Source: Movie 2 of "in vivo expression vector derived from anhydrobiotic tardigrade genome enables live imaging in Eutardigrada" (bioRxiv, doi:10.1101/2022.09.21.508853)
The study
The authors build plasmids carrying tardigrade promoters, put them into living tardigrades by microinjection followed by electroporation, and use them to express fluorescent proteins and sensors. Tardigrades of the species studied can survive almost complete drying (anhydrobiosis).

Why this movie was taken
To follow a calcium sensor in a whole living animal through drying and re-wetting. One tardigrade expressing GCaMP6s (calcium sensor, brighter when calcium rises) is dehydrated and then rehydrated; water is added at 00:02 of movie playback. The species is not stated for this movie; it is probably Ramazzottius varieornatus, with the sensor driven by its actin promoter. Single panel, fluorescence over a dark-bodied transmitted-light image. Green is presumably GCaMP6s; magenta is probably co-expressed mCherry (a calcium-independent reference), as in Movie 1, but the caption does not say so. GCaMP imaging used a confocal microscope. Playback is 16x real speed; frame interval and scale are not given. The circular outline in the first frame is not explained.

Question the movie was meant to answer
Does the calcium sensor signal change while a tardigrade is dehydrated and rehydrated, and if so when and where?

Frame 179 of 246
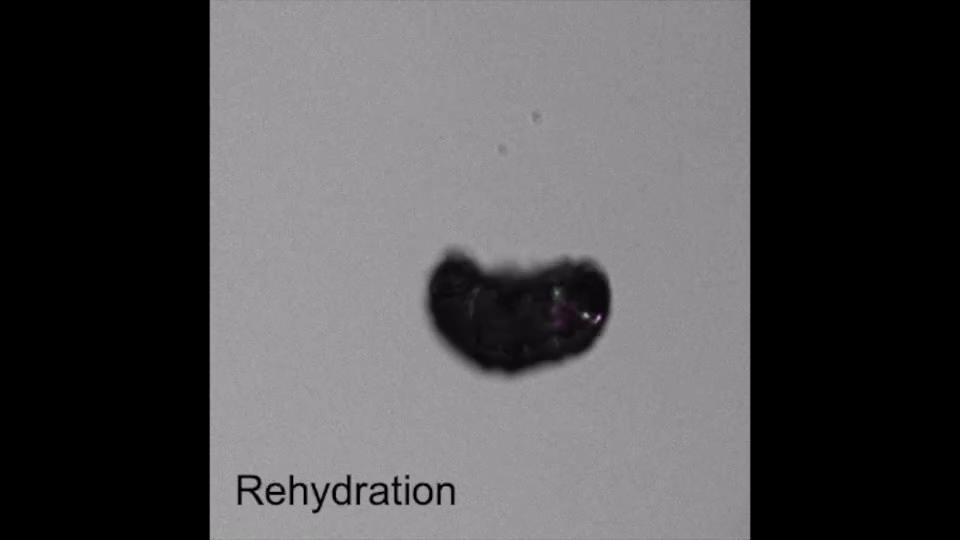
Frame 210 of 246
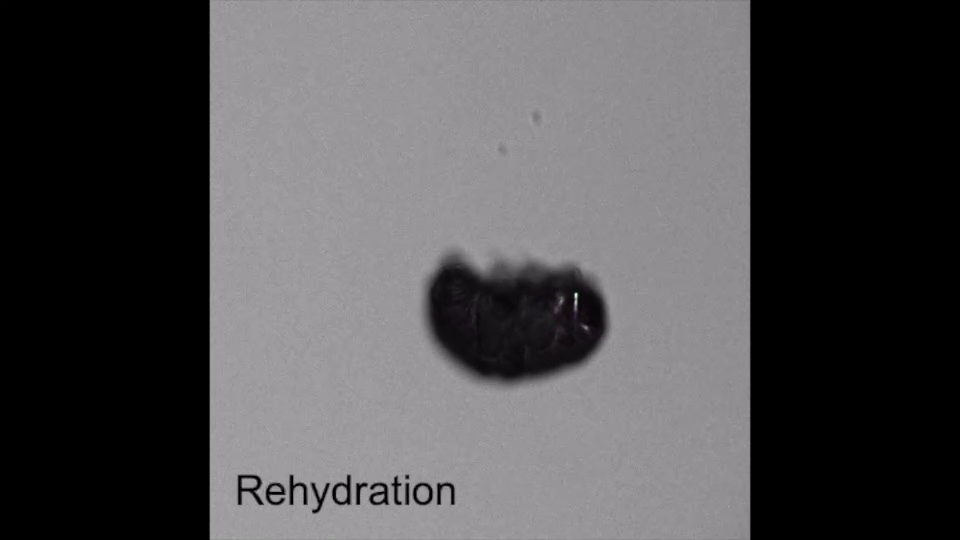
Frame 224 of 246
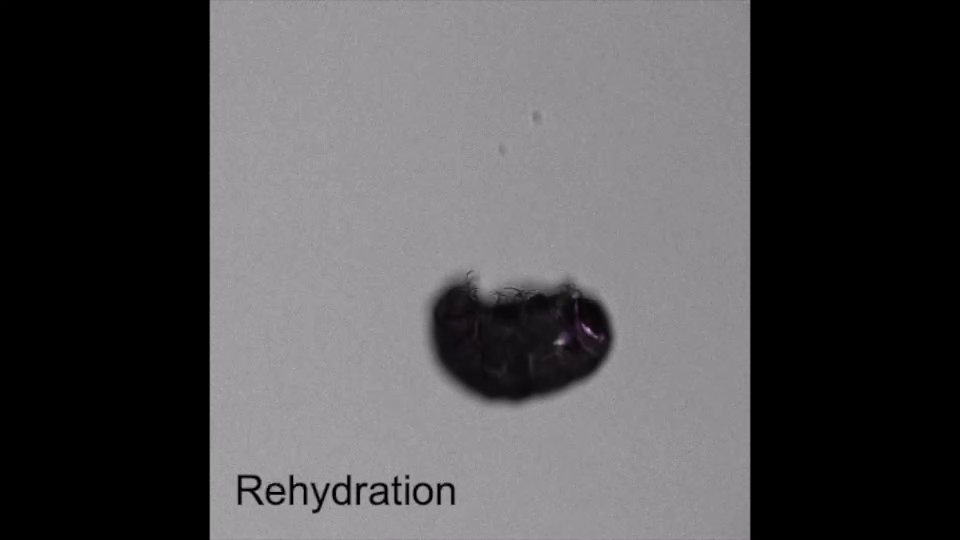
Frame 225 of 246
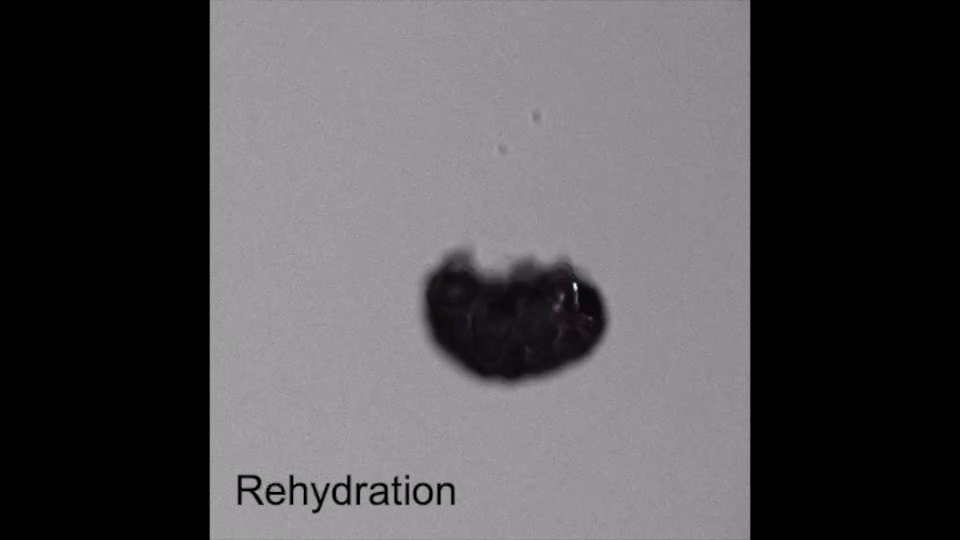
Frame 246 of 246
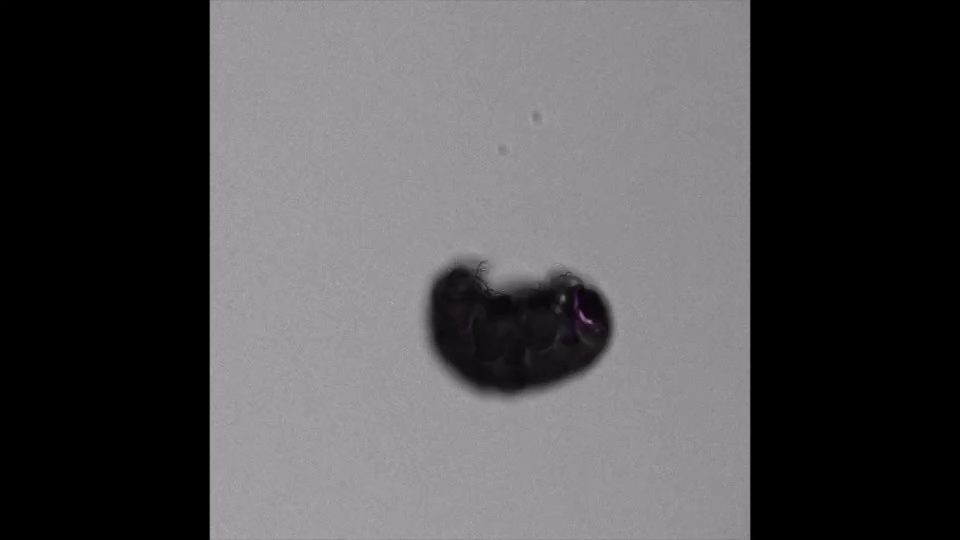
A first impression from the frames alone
One strand changes its GCaMP-to-reference balance while the trunk lies in nearly the same place. The strand is mainly probable mCherry at frame 197, near white at 204, and has a GCaMP-rich tip at 210, while the trunk outline barely moves. A claw then stands just beyond it at 218. At frames 225 and 232 the trunk outline and blurred legs look nearly alike, and the strand's upper end sits at almost the same place. Yet it is a short near-white strip at 225 and a mainly mCherry arc at 232. My earlier notes said its appearance follows body position; this pair weakens that. A slow calcium rise before leg extension, then a fall, would fit a leg muscle. It is the best candidate after rewetting, but a slight roll showing a different cell, or light leaking through the leg base, could do the same.

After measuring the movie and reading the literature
Leg strand brightens in both colours at once
In one rewetted tardigrade, a glowing strand near a leg seems to switch from magenta to white and back, but the calcium colour and the reference colour rise and fall together, so the movie does not show a calcium change; the strand moving in and out of view is the likeliest cause, though this is not proven.

The question was whether one fluorescent strand near a leg reports a calcium rise and fall after rewetting. The evidence is one strand in one animal, and the decisive tests (raw channels, z-stack, crosstalk and calcium-insensitive controls) cannot be run on this file.

The colours described are there: purplish at frame 197, white by 204, slightly green-tipped at 210, white at 225, a magenta arc at 232. What changes is mostly brightness. From 197 to 218 green rises from 49 to 171 and magenta from 61 to 161. In 18 of 18 large one-frame steps both channels moved the same way, and one straight line relates them with R2 0.99. The ratio change comes largely from a small offset that matters when the strand is dim.

The key pair, 225 and 232, is not matched. The leg region differs several-fold more than in adjacent frames, and a claw sharp at 225 is missing at 232. The white tip is present at 230, lost at 231-232 and back at 233, while a neighbouring spot brightens in its absence. The magenta arc already lies beside the white tip at 230 and 233. That suggests two portions, or two cells, entering and leaving the section, rather than one cell cycling its calcium.

Two results count against that reading. Brightness follows tip position over the slow rise at 192-220 (rho -0.92), but frame by frame the link is weak (rho -0.23, p 0.25). The sharp rises at 198 and 203 came with only 1 px of tip movement. And in Movie 1, with the body still, magenta rises along with green in what look like real events, with a slope of 0.36-0.85 depending on window and mask, near the strand's 0.92-0.95. So equal changes do not exclude calcium. Movie 1 cells do turn clearly green, which the strand hardly does.

The preprint claims for Movie 2 only a GCaMP increase during dehydration; no figure or supplement inspected plots rehydration. Movement artefacts common to GCaMP and a red reference are well described (PMC9518861), and leg muscles with merging strands are known (PMC6837179), so muscle is plausible but unproven.

Conclusion: a real change in appearance, not shown to be calcium. Movement through the section is the best explanation (about 65%, inferred), firmer for 221-239 than for 198-220, where a calcium contribution remains possible.

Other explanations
1. Genuine calcium rise at 198-220 with green leaking into magenta: about 23%. For: slight green excess at 209-220; sharp rises at 198 and 203 without trunk movement; Movie 1, whose body was still to within 0.4 px, has events in which M rises with G. Their dM/dG depends on window and mask, 0.36-0.85 (0.81 in the cruder), so the strand's 0.92-0.95 is higher but not decisively so, and display scaling may differ. Against: Movie 1 events turn clearly green, the strand hardly does; does not explain 230-233.
2. Transmitted light leaking through the leg base, alone: about 8%. For: the change is nearly colourless. Against: the tip reaches about 240, brighter than the surrounding grey field by eye; lensing not excluded.
3. Clipping or video colour compression, alone: about 4%; probably contributes to the white look and to tints when dim. Against: the joint rise is present at unclipped frames 198-210.

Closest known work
Nearest opened: PMC9518861 (passages), two-channel correction of movement artefacts with GCaMP and RFP. Same: movement changes both channels and can look like activity. Differs: method paper on neurons in moving animals, not tardigrade. Nothing is left as new beyond one more instance.
PMC6837179 (passages): leg muscles of H. exemplaris; branched cells whose strands merge distally make a leg muscle plausible. Differs: fixed, no calcium.
PMC3877342 (passages): muscle needed for tun formation in R. coronifer. Differs: no calcium imaging.
PMC9945988: tried, unavailable. PMC10691217 and PMC10691207: search results only, not opened. Six searches returned no other tardigrade GCaMP study.

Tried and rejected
GCaMP-only rise: rejected, M followed G in 18 of 18 large steps. Repeated frames: no identical pair among 92-246. Focus alone: not proven; general sharpness tracked the ratio weakly (rho 0.28), claw contrast showed no clear relation. Tip movement as frame-by-frame driver: not supported. First thought that an M rise excludes calcium: withdrawn. My earlier single Movie 1 slope of about 0.6 was one window; the range is 0.36-0.85. Arm readings at x=605 discarded as body edge; fixed-box tip readings rechecked with a tracked path.

